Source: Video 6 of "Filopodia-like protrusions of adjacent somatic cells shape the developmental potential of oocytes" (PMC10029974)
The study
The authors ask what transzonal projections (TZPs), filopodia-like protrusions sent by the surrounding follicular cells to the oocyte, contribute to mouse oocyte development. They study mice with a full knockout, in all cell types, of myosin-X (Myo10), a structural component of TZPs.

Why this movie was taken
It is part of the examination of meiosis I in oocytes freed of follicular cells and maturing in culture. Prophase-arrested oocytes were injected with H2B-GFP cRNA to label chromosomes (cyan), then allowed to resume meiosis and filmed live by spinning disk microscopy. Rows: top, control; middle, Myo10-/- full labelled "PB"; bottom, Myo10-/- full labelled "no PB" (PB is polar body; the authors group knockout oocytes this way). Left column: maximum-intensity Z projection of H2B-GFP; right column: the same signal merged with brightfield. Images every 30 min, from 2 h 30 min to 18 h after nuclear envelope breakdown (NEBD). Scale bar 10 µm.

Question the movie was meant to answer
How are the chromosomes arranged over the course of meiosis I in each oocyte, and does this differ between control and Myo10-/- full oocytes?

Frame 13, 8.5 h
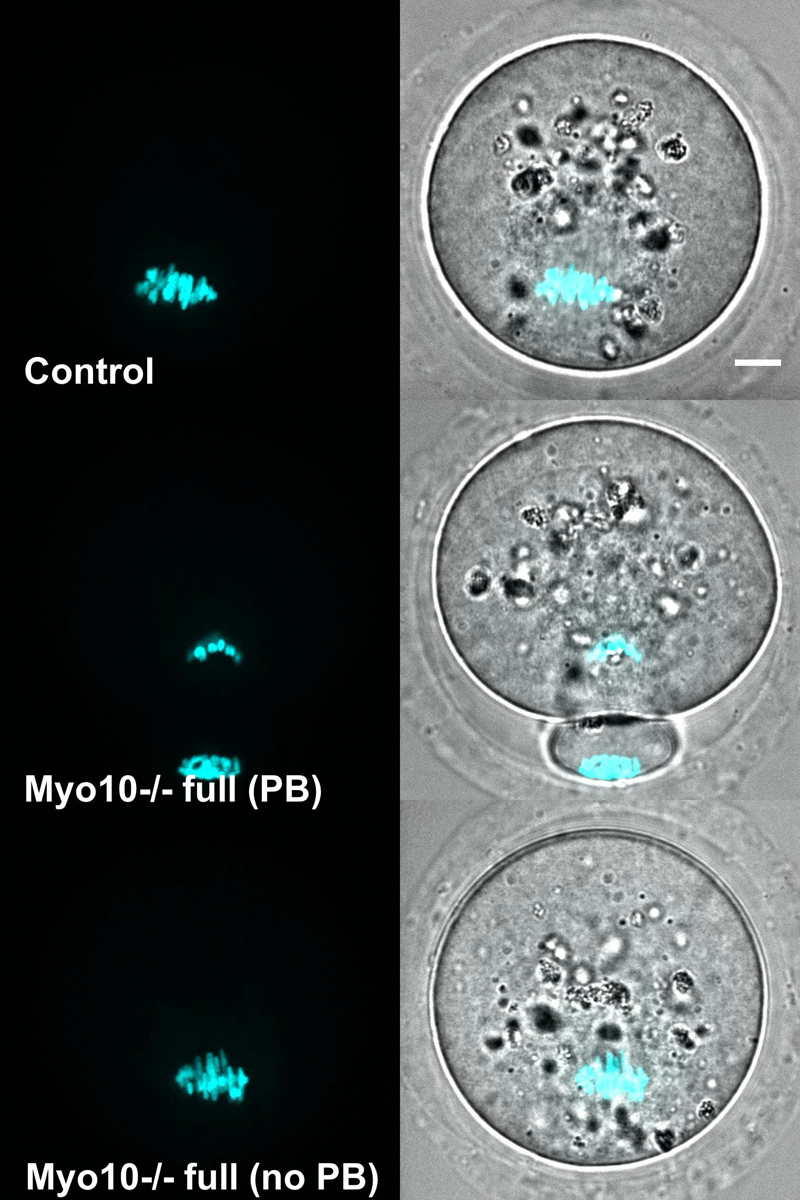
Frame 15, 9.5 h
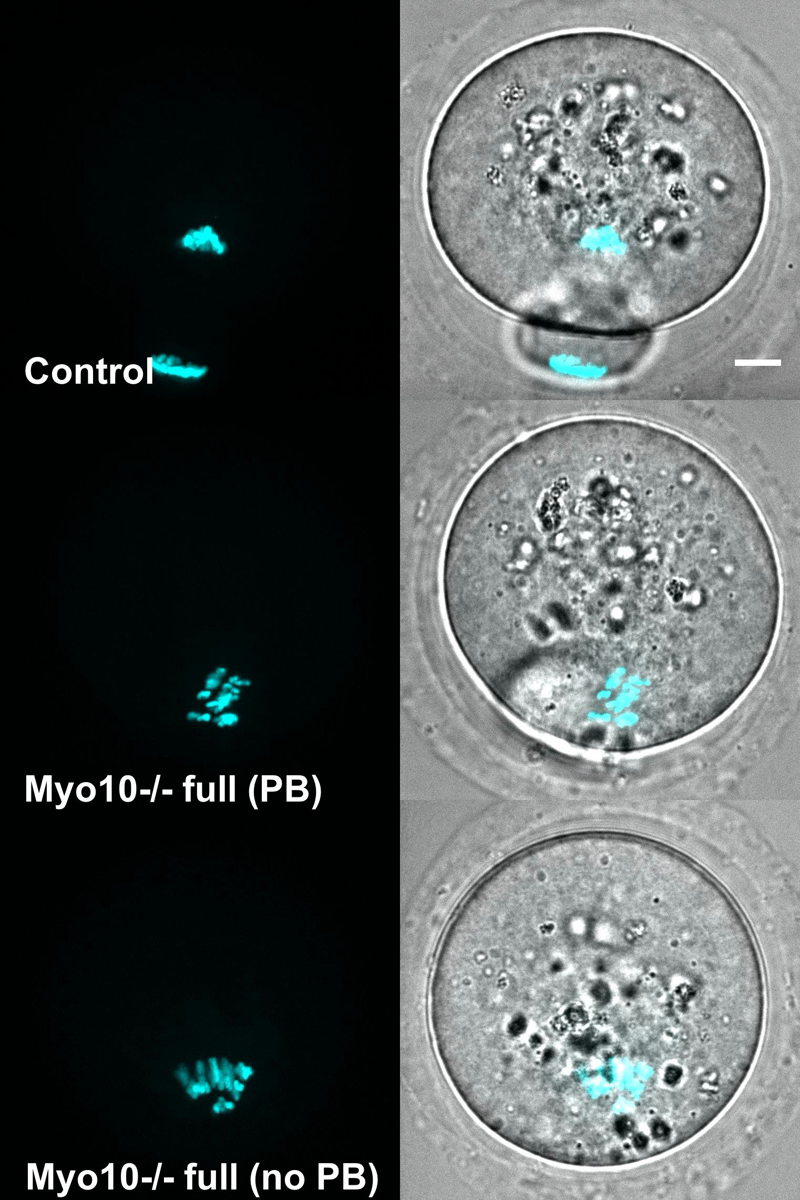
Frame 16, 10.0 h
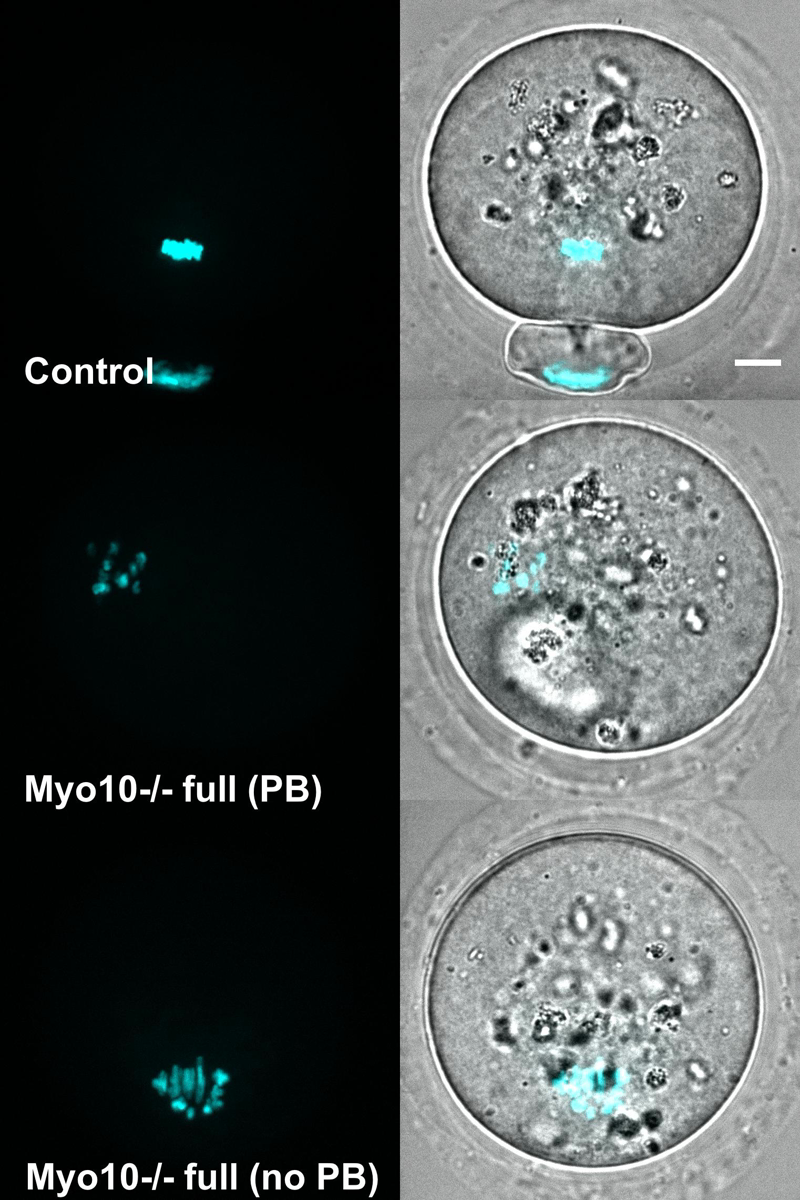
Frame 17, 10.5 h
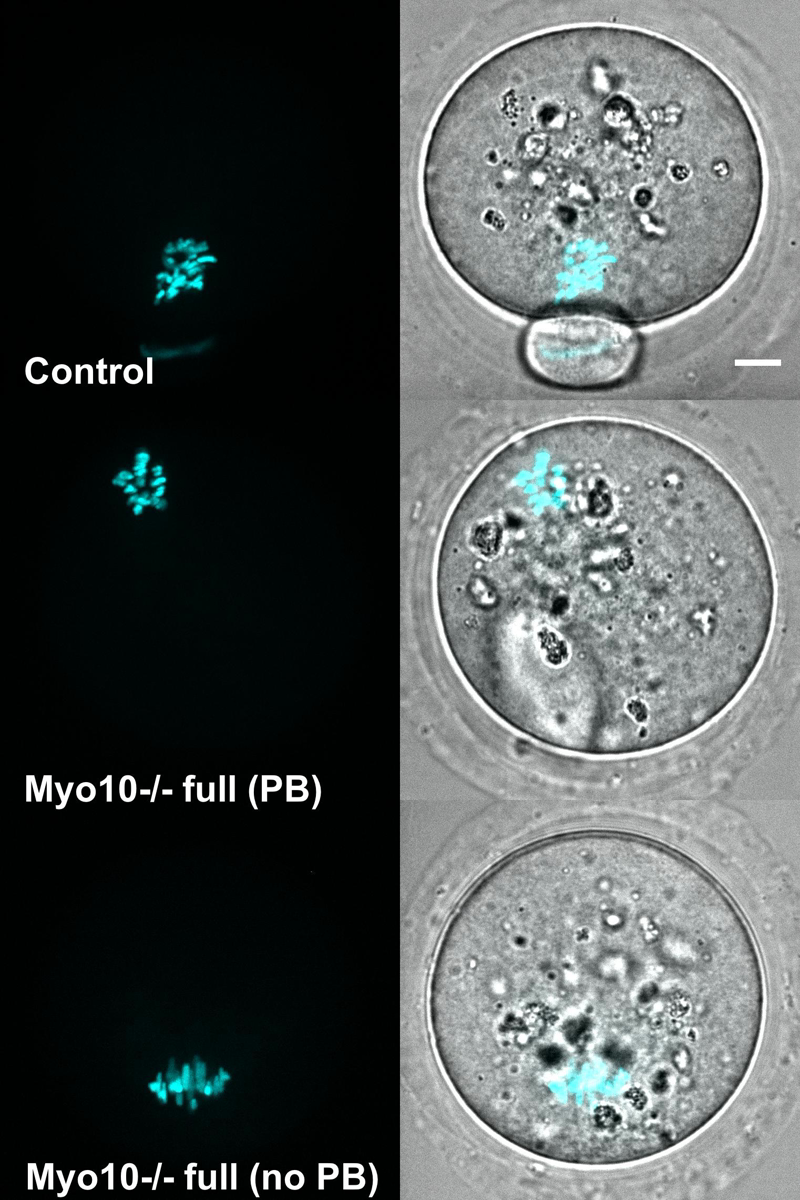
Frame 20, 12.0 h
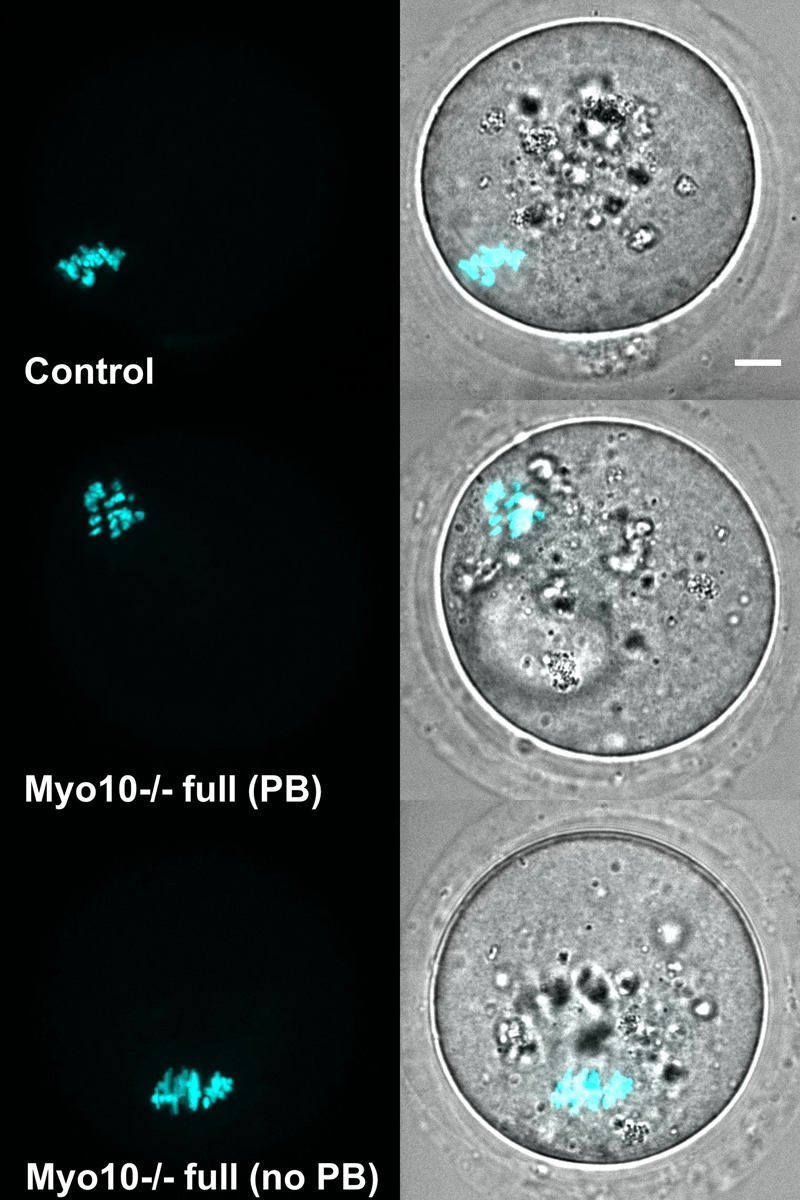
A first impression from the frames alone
Bivalents are drawn into fine parallel threads for hours without homologues separating. Frames show: the compact parallel bivalents of 8.5 h become thin threads by 13.5 h, some near 10 µm long, and the plate deepens from about 10 to 16 µm by 15 h without two sets forming. Established knowledge: this shape fits bi-oriented homologues held by arm cohesin while separase is inactive. Inference: the spindle engages most bivalents, so the block is probably in anaphase triggering or in a few unsatisfied attachments rather than in general alignment. Slow extension could also reveal chromatin compliance or gradual cohesion weakening not seen in a normal-length metaphase.

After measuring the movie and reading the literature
Stalled egg's chromosomes stay joined, loosen late
In one mouse egg cell that never completed its first division, the paired chromosomes stayed in one group to the end of filming and spread out modestly after about 13.5 hours, but whether single pairs really stretched is not established, because similar rods appear earlier and in the normal egg.

The main test this finding needs came out weak. If bivalents are drawn out during arrest, individual rods should lengthen beyond what the earlier plate and the control show. In the one arrested oocyte, the three longest rods average 7.4 µm at 8-13 h, 9.0 at 13.5-16 h and 8.4 at 16.5-18 h. But a circular-shift test gives 3 of 21, and only 3 of 10 late frames exceed the longest control value. The simple rank tests (p 0.004-0.045) treat frames of one cell as independent. Three-dimensional lengths, kinetochore distances and controls arrested for the same time cannot be obtained from these files.

What is seen is this. The chromosomes stay in one plate and never form two sets to 18 h (1 of 1 oocyte). Many rods lie parallel. After about 13.5 h the plate loosens: brightness-scaled projected area goes from 98 to 115 and then 124 µm2, with 9 of 10 late frames above every 8-13 h frame and all 10 above every control frame. Its vertical extent rises by about 2 µm but mostly stays within the control's. Plate depth at 15 h is about 14 µm, not 16.

Several results speak against 'drawn into fine threads for hours'. Nothing changes from 8 to 13 h. Rods were just as distinct at 5.5-7.5 h, before the plate tightened. Widths show no thinning. The control has an 11 µm rod at 7 h. Bright humps along the longest traces suggest overlapping neighbours.

The likeliest reading is an ordinary metaphase I arrest with a modestly loosening plate; projection effects alone are the main rival. The mechanism is untested. Bi-orientation, intact cohesion and inactive separase are inferred, and compact bodies off the plate at 9.5-10 h allow, without proving, unstable attachments. In a different arrested oocyte the spindle does not lengthen.

The source paper reports the arrest and calls the chromosomes aligned from one plate measurement at 12 h. Fig 5F shows this plate at 12 h, and Fig 5G gives a control height range of 9-14 µm. Fig S5 has no arrested chromosomes. Later loosening is not reported, but stays close to that range.

The nearest known result is stretching of joined bivalents after Sgol2 loss; a damage arrest with bivalent stretch retained is also known. What is left as new is a possible late loosening in one cell, too little to claim a property of Myo10-/- oocytes.

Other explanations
1. Projection only (rotation, overlap, end-to-end neighbours): about 30%. For: the failed rod-length test, humps on long traces, frame-to-frame changes in appearance. Against: brightness-scaled area up 17% (13.5-16 h) to 26% (16.5-18 h), width not reduced; a rotating plate could still raise area.
2. Gradual cohesion weakening under load: about 8%. For: late onset. Against: rods partly shorten by 16.5-18 h; no separated homologues; no control held in metaphase for the same time.
3. Separated homologues or univalents in line: about 2%. Against: no gap between two sets in any frame; cannot be fully excluded without kinetochore label.
4. Spindle elongation: not seen in the 1 arrested V5 oocyte, a different cell.
5. Bleaching, gain, saturation: unlikely; saturated fraction 0-10%, summed signal 255-428 with no steady loss; area rise survives per-frame threshold scaling.

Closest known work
Nearest: PMC3816256 (passages opened). Sgol2-deficient mouse oocytes: bi-oriented bivalents stretch more at metaphase I, cohesin still present, spindle length unchanged; not attributed to metaphase duration. Same: bivalents long but joined. Differs: kinetochores marked, other genotype, no late onset. Left as new: only a possible late loosening after 13 h of arrest, in 1 oocyte.
PMC7363986 (passages opened): inter-kinetochore distance 4.87 -> 5.31 µm in vitrified oocytes at 6 h; cites a normal stretching phase at 2-4 h.
PMC5665484 (passages opened): DNA-damage checkpoint arrest in meiosis I with bivalent stretch not reduced, at 7 h.
PMC2082075 (passages opened): cites that loss of separase blocks all bivalent separation.
PMC13192740 (preprint, passages opened): excess cohesion impedes anaphase I in juvenile oocytes; there anaphase starts.
PMC4319955 (passages opened): PLK1 inhibition blocks anaphase I; passages read give no late stretching.
Opened with no keyword match, so uninformative: PMC8629431, PMC3898714, PMC12436617, PMC8282184.

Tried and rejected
Hessian skeleton fragmented merged rods; its lengths not used for the trend. Wide-angle line search ran diagonally across chromosomes; replaced by a narrow-angle version in four settings, which recovers the visible control rod at 7 h. Unconstrained rectangle angles sometimes took the wrong axis (7.0 h), so bin means are given and vertical extent was tested separately. A check's no-PB table was cut off and re-run. Rejected: monotonic stretching from 8.5 h, thinning, 16 µm depth. Downgraded after a check: late lengthening of individual rods, which I first called confirmed. Missing and not possible here: 3D lengths, kinetochore distances, several arrested oocytes, time-matched arrested controls, securin, cyclin B1, separase and Mad2 readouts.

